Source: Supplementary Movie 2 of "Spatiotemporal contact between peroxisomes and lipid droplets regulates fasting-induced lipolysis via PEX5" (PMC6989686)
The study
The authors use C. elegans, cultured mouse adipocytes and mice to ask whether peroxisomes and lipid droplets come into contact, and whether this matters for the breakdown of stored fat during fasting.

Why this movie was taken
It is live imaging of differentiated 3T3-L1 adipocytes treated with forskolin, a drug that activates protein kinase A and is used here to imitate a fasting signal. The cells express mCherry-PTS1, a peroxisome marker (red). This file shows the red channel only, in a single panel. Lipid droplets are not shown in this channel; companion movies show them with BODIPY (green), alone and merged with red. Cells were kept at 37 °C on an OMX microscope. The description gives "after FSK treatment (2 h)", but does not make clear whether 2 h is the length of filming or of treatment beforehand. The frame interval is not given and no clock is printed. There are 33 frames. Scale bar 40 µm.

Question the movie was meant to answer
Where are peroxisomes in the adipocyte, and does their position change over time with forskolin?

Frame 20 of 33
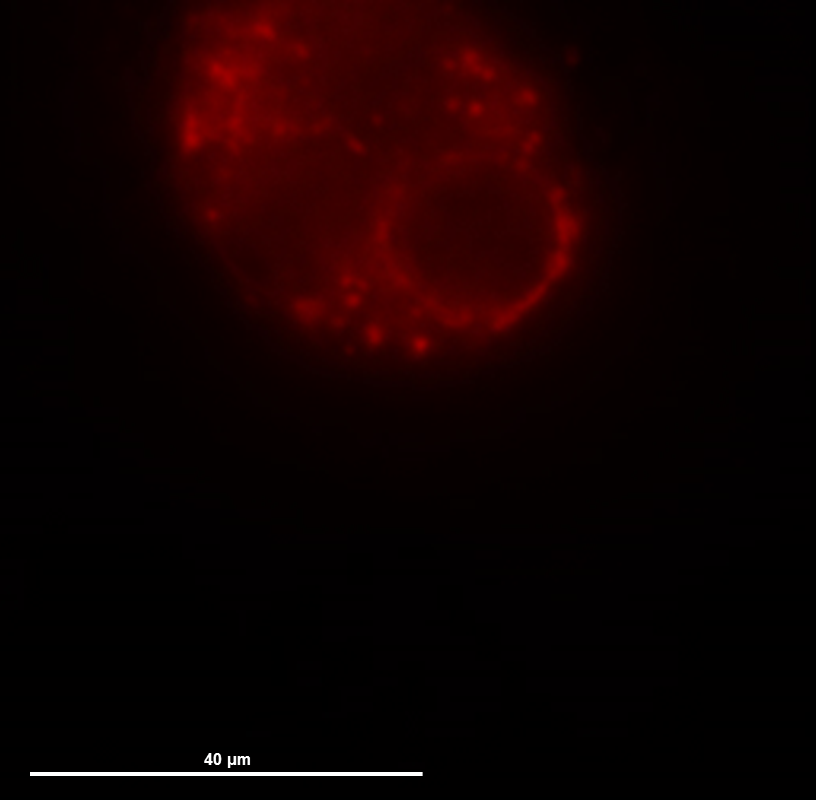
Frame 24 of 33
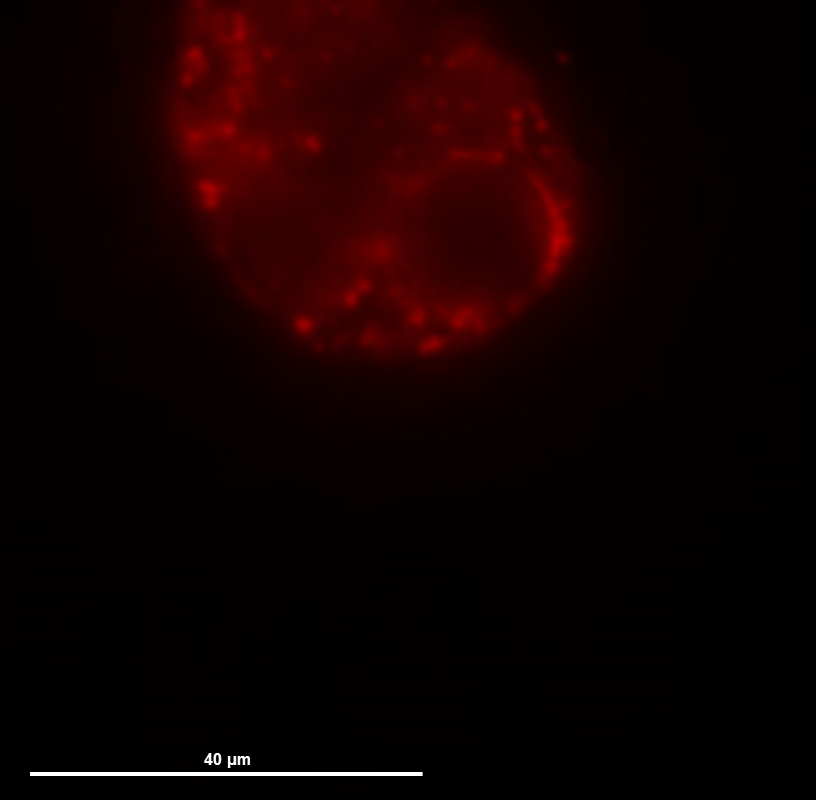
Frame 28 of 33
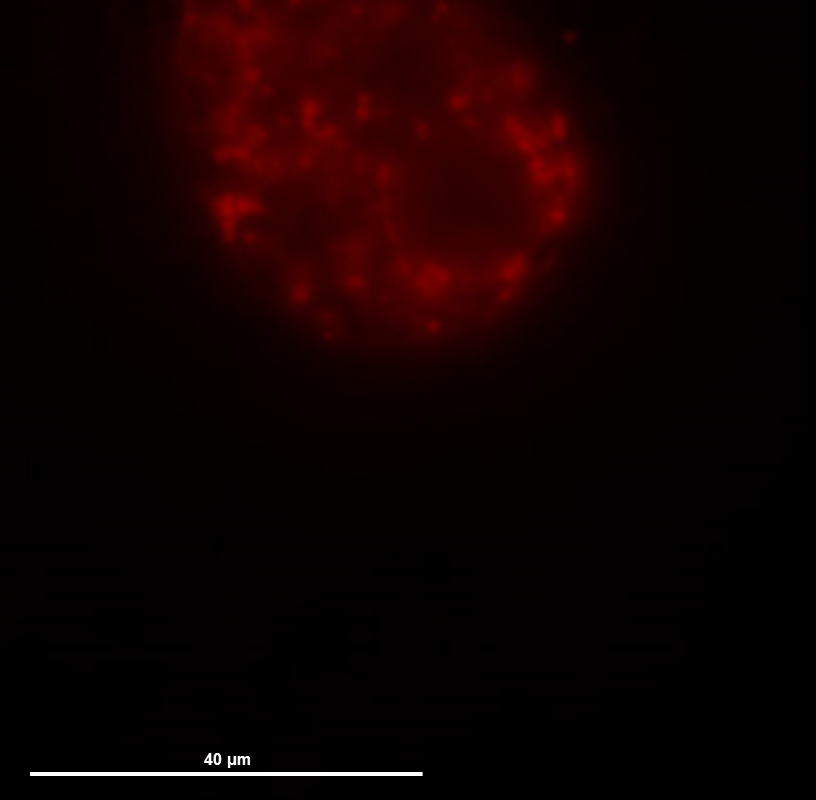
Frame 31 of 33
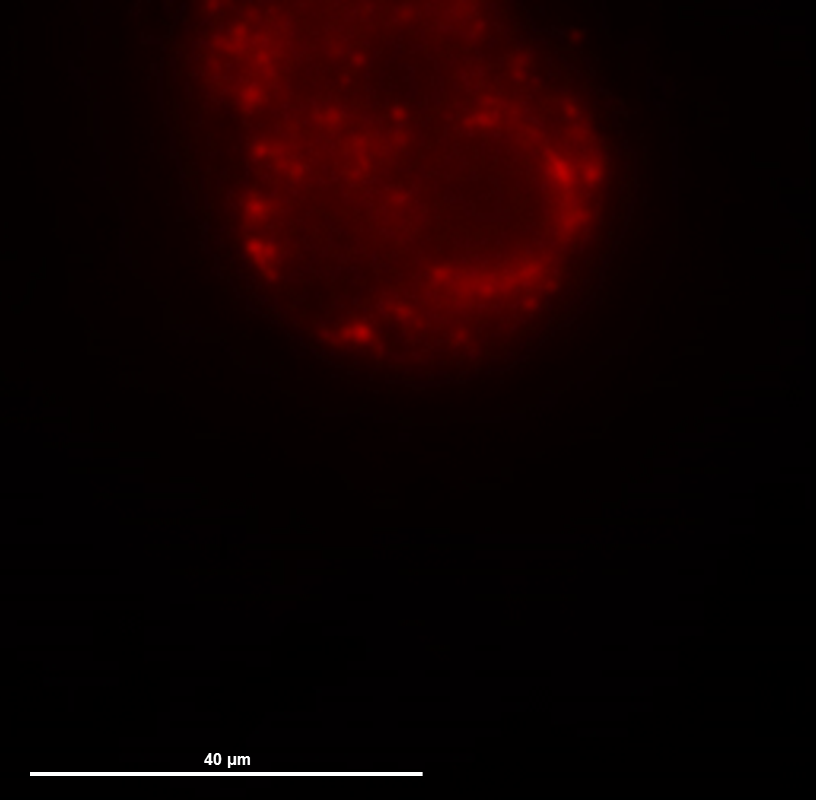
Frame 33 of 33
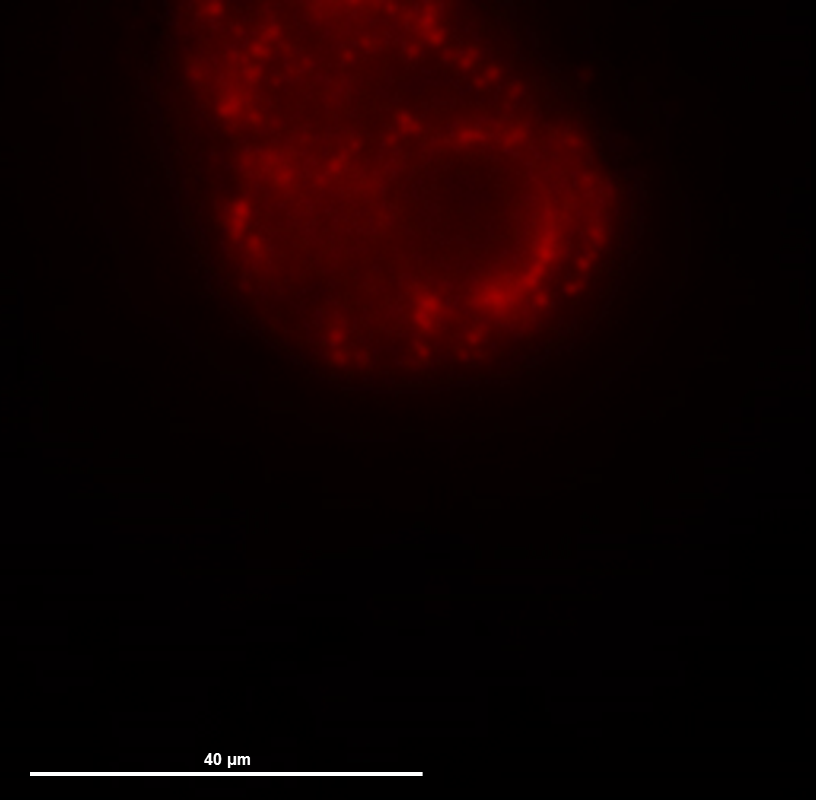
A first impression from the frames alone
One rim layer of peroxisomes becomes two as the cytoplasm widens, and an inner band stays at the droplet. Seen: in frames 20-23 one line of marker runs along the outer rim, with little cytoplasm between droplet and cell edge. It thickens in frames 24-25 and becomes staggered in 26. In 27 it shows a second short line outside the first, at the upper outer rim. By 31-33 an inner band and an outer row of puncta are separate, and by 33 the split reaches the lower outer quadrant. Inference: the earlier notes explained rim occupancy mainly by confinement in a thin layer. Once the layer is several µm wide, confinement alone predicts that peroxisomes spread through it. Persistence of an inner band suggests that a subset is held at the droplet while another is held at the cortex. A tilt that projects two heights into one plane could give the same picture.

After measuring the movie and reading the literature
Peroxisomes form two rows beside a fat droplet
In one fat cell, the strip of cytoplasm beside a fat droplet looks wider late in the movie and peroxisomes there lie in a band against the droplet and a row farther out, but the cell tilts at the same time and the gap between the rows depends on how the cell edge is drawn, so separate anchored groups are not shown.

The question is whether peroxisomes beside the right-hand lipid droplet go from one row to two as the cytoplasm widens, and whether some are held at the droplet and others at the cortex. The second part needs a z stack, a membrane label, a tether or transport block filmed live, an untreated cell and tracking of single puncta. None is available, and there is one cell.

What is seen. The merged and red movies show the same cell frame for frame, so distance was measured from a droplet edge fitted in BODIPY. Between frames 23 and 33 the layer at the outer rim grows from about 2-3 to 4.5-6.6 µm. A separate outer peak appears in the outer-rim sectors in 6 of 10 late frames (28-33), against 1 of 23 earlier frames. It lies in the upper outer sector and, in frame 33 alone, just below the horizontal. Farther down there is only a shoulder. The inner peak stays about 0.4-0.8 µm from the droplet, and in frames 31-33 the inner third holds 43-48% of spots, more than an even filling gives, at all three definitions of the cell edge tried. So confinement in a thin layer does not by itself explain the inner band.

What went against it. The sparse zone between the rows is present at two edge thresholds and gone at the third (25/17/10 spots). In frames 27-30 there is no gap. In frames 1-12 spot counts mostly fit an even filling, although 8 of 23 earlier frames have a double peak, nearly all near the cell body. The inner band also moves round the rim by frame 33, so it is not fixed to one stretch.

The cell tilts during the same frames. The left droplet blurs, the line between droplets turns by about 30 degrees, and their projected distance falls below the sum of their in-focus radii. Part of the widening may be a new view of an existing arrangement. The right droplet's sharp edge speaks against pure projection; similar spot widths do so only weakly.

In the paper, Supplementary Fig. 1f shows this cell during 2 h of forskolin. Its last panel matches about frame 23, before the two rows. The paper reports movement onto droplets and shows peroxisomes left in the cytoplasm. A review already places peroxisomes beside both droplets and plasma membrane.

Verdict: a widening layer, a persistent inner band and an outer row in part of the rim are seen in one tilting cell. A clean split and two anchored groups are not established.

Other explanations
(1) Pure projection of two heights (about 0.25). For: concurrent tilt; signal 1-2 µm inside the droplet in frame 33 is 77-81 beside the band against about 50-60 on most of the remaining rim. Against: the right droplet's edge stays sharp (edge width 1.9-2.1 µm); spot widths are similar in frames 31-33 (median 1.69 inner, 1.86 µm outer), but that test is weak because outer spots are clearly broader in earlier frames (2.26 against 1.52 µm in frames 1-12). 
(2) Two held subsets, at droplet and cortex (about 0.07). For: middle deficit at 2 of 3 edge thresholds in frames 31-33. Against: absent at the third threshold; 3 consecutive, non-independent frames of 1 cell; inner band moves round the rim; 'outer third' is defined from the same red signal, not from a membrane label. 
(3) Even spread or confinement alone (about 0.09). For: earlier spot counts mostly fit it. Against: late inner excess. The simulation's diffuse and spot levels are guesses. 
(4) Image artefact (about 0.04). Against: red agrees between files and frames are not repeats; profile peaks are far below saturation. Lensing by the droplet was not tested.

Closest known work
Nearest opened: PMC6989686 (source, passages and figures): same cell, peroxisomes moving onto droplets, with others left in the cytoplasm. Left as new: only that an outer row appears beside the rim band in 6 of 10 late frames of this one cell. 
PMC7344225 (passages opened): review; electron microscopy shows peroxisomes beside both lipid droplets and plasma membrane; names the M1 Spastin-ABCD1 droplet tether. Same two locations; no adipocyte two-row live data in the passages read. 
PMC10154930 (passages opened): peroxisome groups in brown adipocytes, some lipid-body-associated; fixed rat tissue, no cortical row in the passages read. 
PMC7659723 (abstract only): a subset of yeast peroxisomes is held at the cortex by Pex3-Inp1; other organism. 
PMC5888202 (abstract only): Miro1 in peroxisome motility. 
PMC6683741 (Spastin tether) could not be opened.

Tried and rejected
My earlier reading that spot counts show two rows in frames 1-12 at both droplets: not supported beyond even filling, except marginally at one width cut. Gap in frames 31-33 as a firm result: lost at the 25% edge threshold. Left droplet in frames 27-33 as comparison: 6/12/3, no two-row pattern, but out of focus and poorly fitted. Spot width as a focus test: weak. Outside speck as reference: mistracked in some frames, such as 29. Tracking puncta to tell splitting from arrival: not attempted, since they cannot be matched by eye from frame to frame.

